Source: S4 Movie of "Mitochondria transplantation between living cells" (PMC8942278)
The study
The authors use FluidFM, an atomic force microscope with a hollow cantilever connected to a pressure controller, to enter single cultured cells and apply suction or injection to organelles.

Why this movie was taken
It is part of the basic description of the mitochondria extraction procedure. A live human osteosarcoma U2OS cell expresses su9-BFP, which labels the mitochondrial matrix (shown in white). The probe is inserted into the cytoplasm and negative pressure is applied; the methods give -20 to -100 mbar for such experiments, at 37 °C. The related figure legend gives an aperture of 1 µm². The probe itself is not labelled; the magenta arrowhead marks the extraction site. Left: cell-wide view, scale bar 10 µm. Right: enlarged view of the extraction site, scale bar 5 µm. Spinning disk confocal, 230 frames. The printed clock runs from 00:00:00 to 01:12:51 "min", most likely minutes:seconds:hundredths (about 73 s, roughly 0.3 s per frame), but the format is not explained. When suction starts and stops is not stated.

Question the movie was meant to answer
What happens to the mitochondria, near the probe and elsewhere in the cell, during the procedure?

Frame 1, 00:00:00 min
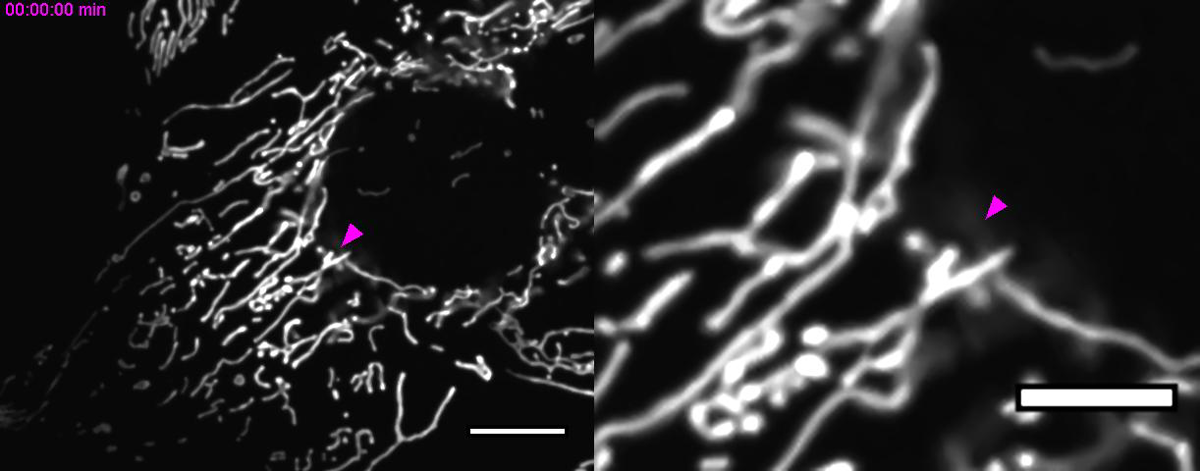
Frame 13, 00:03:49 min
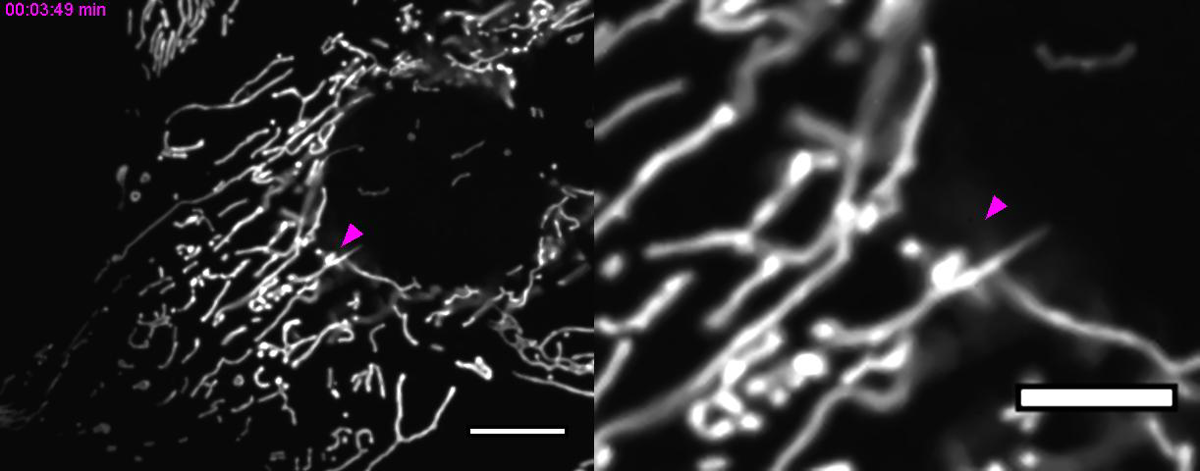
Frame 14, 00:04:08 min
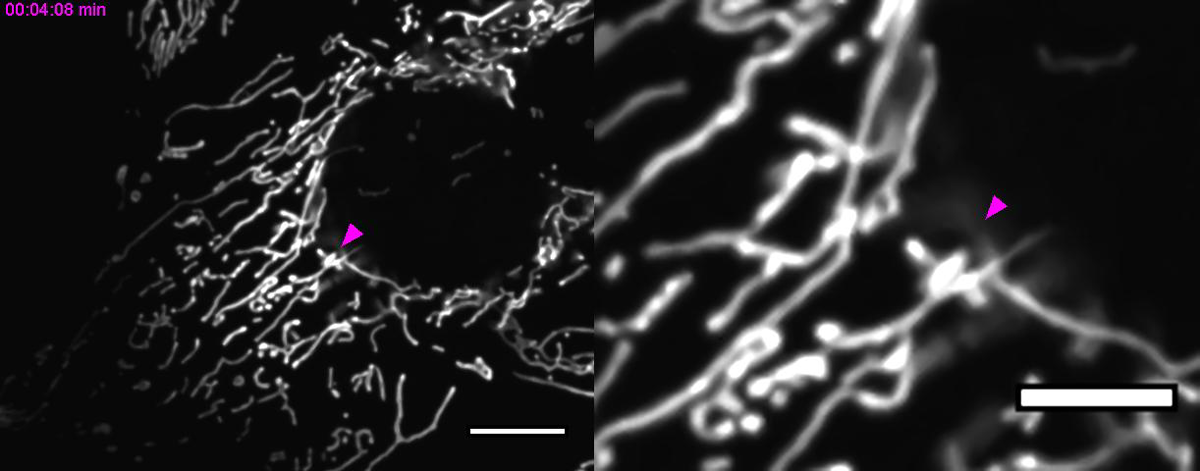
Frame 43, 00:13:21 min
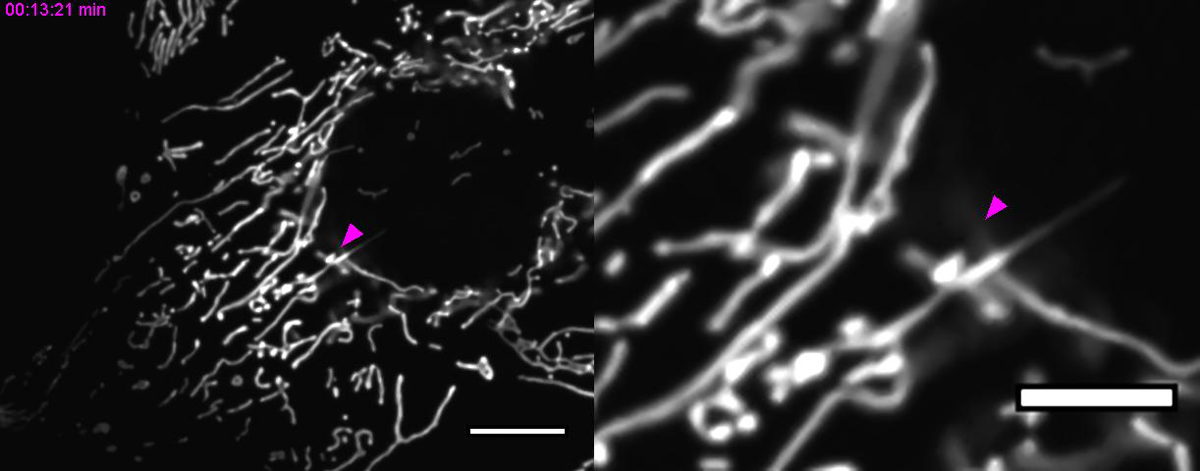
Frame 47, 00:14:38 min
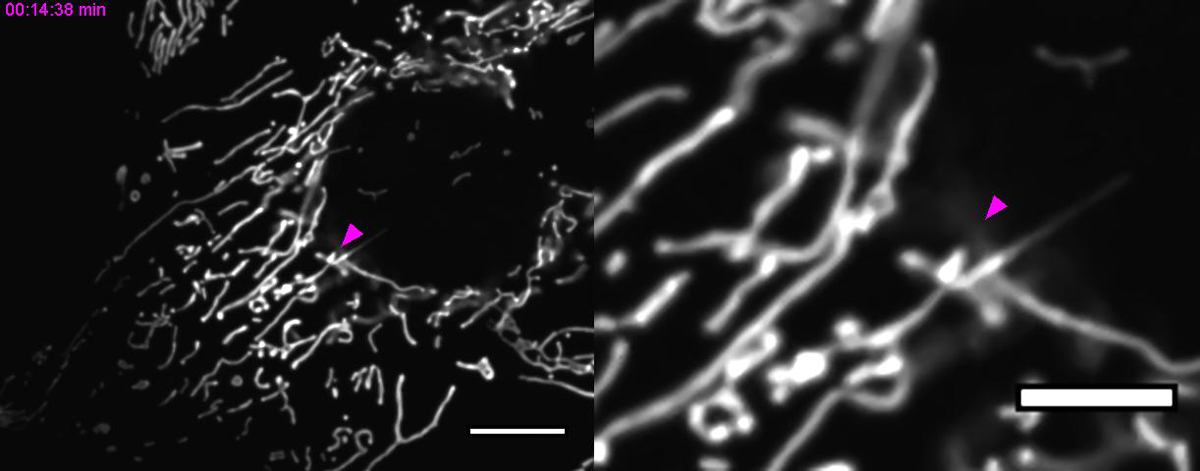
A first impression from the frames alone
A thin matrix-filled spike extends past the site, survives separation from its parent and then retracts faster than it grew. Seen: the spike grows at a near-constant 0.2-0.3 µm/s (fast clock reading) and passes the arrowhead before any convergence. It keeps growing after its bridge to the parent fades, then withdraws at up to about 0.9 µm/s once the surrounding network is being pulled. Established: KIF5B drives thin tubules of this kind in other mammalian cells. Inference: this is motor-driven tubulation that may be triggered or unmasked by probe contact, with motor detachment at the pull. The nearly unchanged tip speed after loss of the parent suggests that the parent's load did not limit the speed.

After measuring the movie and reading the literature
Mitochondrion extends and retracts a thin tubule
In one cell, while a probe was being used to pull mitochondria out, one nearby mitochondrion pushed out a hair-thin tube whose tip travelled about 7 micrometres and then came back, at its fastest about five times quicker; it showed no sign of separating from its parent, and such tubes are already known from undisturbed cells.

What cannot be tested comes first. This movie labels only the mitochondrial matrix, gives no pressure timing and has no probe-free control, and there is one long spike in one cell. Cause and mechanism are therefore inferred.

The spike itself is real. A thin, matrix-filled tubule grows from the branched mitochondrion at the nuclear edge and runs straight over the nuclear area, in both panels. It is already a stub at the start. Fig 2F labels the same movie in seconds, which settles the clock.

The tip advances about 7 um by frame 82 and peaks near frame 92, at 0.17 to 0.37 um/s depending on the window. It then withdraws in two bursts with a pause between them: about 1.4 um/s, nearly still, then about 0.85. On the way back it keeps within 0.14 um of its outward path.

Three parts of the first reading fail or weaken. No separation from the parent is seen: signal is continuous over the measured length and the root looks joined, although the innermost part could not be quantified. Speed was not constant: it was slowest at frames 49 to 60. That slowing cannot be pinned on the network jump at frames 47 to 49, because one tracker shows it starting earlier. And withdrawal did not coincide with an abrupt pull: the root moved less than 0.1 um and no large image jump occurred meanwhile. Sister branches had begun to shorten about 3 s before, yet the spike was still growing then, so tension is a possible but unproven helper.

The simplest account is ordinary mitochondrial tubulation. KIF5B-driven tubules that extend and retract are described in unmanipulated cells (PMC7478960). In PMC10998583, 19.5% of 601 spontaneous tubulation events ended in division and the rest in retrieval, and few formed after nocodazole. Attachment to a growing and then collapsing microtubule end fits the movement almost as well. Direct pulling by suction is unlikely, since the tip travels away from the site.

Nothing shows that the probe triggered it. A second, unrelated mitochondrion over the same nucleus put out a 0.6 um branch during the same period. None of three other movies showed a comparable spike, but only 6 of 27 scan candidates were inspected closely and S6 only by sampled frames.

The source paper shows the spike faintly in Fig 2F at 28 s and does not discuss it; S5 Fig and S1 Text treat pearling and artificial kinesin pulling. Verdict: a clear single example of a known behaviour, new only in its setting.

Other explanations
1) Tip attached to a growing microtubule end, then collapse or detachment. For: speed in the polymerisation range (established knowledge); fast-pause-fast return; reconstituted tubes retract on depolymerisation or detachment (PMC7090928); mitochondria at growing tips (PMC4538849, abstract). Against: growing end gives about 0.5 pN; the mitochondrial case is mitotic exit. About 0.25. Needs a microtubule label.
2) Hitch-hiking on a moving organelle. For: named as a pulling source in PMC10998583. Unlabelled here. About 0.1.
3) Direct pull or push by probe flow during growth. Against: tip travels away from the site for 29 s, while suction should draw it in; the paper places force at the aperture. About 0.05. Needs the pressure log.
4) Suction tension in the parent helps retraction (not exclusive with the others). For: sister branches shorten from about f83, 3 s before retraction; the paper says tension spreads along connected tubes. Against: no network step or root movement at f92-113; the spike was still growing at f84-91 (0.17 um/s) while sister branches were already shortening; retrieval is the usual fate. About 0.3.
5) Artefact of focus, bleaching or splice: excluded.

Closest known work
Nearest: PMC10998583 (opened): spontaneous and kinesin-pulled thin tubules, mostly retrieved, sometimes cut; COS-7, fission also in U2OS. Same life cycle; differs in that no probe is present.
PMC7478960 (opened at passages): KIF5B-driven dynamic tubulation, 80-350 nm tubules extended and retracted along microtubules; same behaviour. It cites the original Wang 2015 Cell Research paper, not found in the search and not opened.
PMC7090928 (opened at passages): in vitro tubes drawn by microtubule ends; rival mechanism.
PMC4538849 (abstract only).
PMC8942278 (source): suction-induced pearling, not tubule extension.
Left as new: only the setting, one tubule growing and being retrieved beside a FluidFM extraction site.

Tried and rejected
The right-panel ridge tracker loses the tip at about f85-96 as it reaches the panel edge, so the left panel was used there. A fixed-axis profile gave unstable tips and its speeds were discarded; a per-column ridge search with a sigmoid fit replaced it. The two trackers differ by up to about 0.1 um/s in single windows: for f30-46 a check gave 0.30 um/s, f37-47 in a check gave 0.22 and f34-47 in a check gave 0.25. A check gave slower retraction (-0.43 and -0.77) from the right panel over f98-113, which misses the fast start. My first draft tied the f49-60 slowing to the network jump; the f37-47 window weakens that. Right-branch end tracking mostly failed. The S5 and S7 scan could miss faint or crowded tubules, and most of its candidates were not inspected.

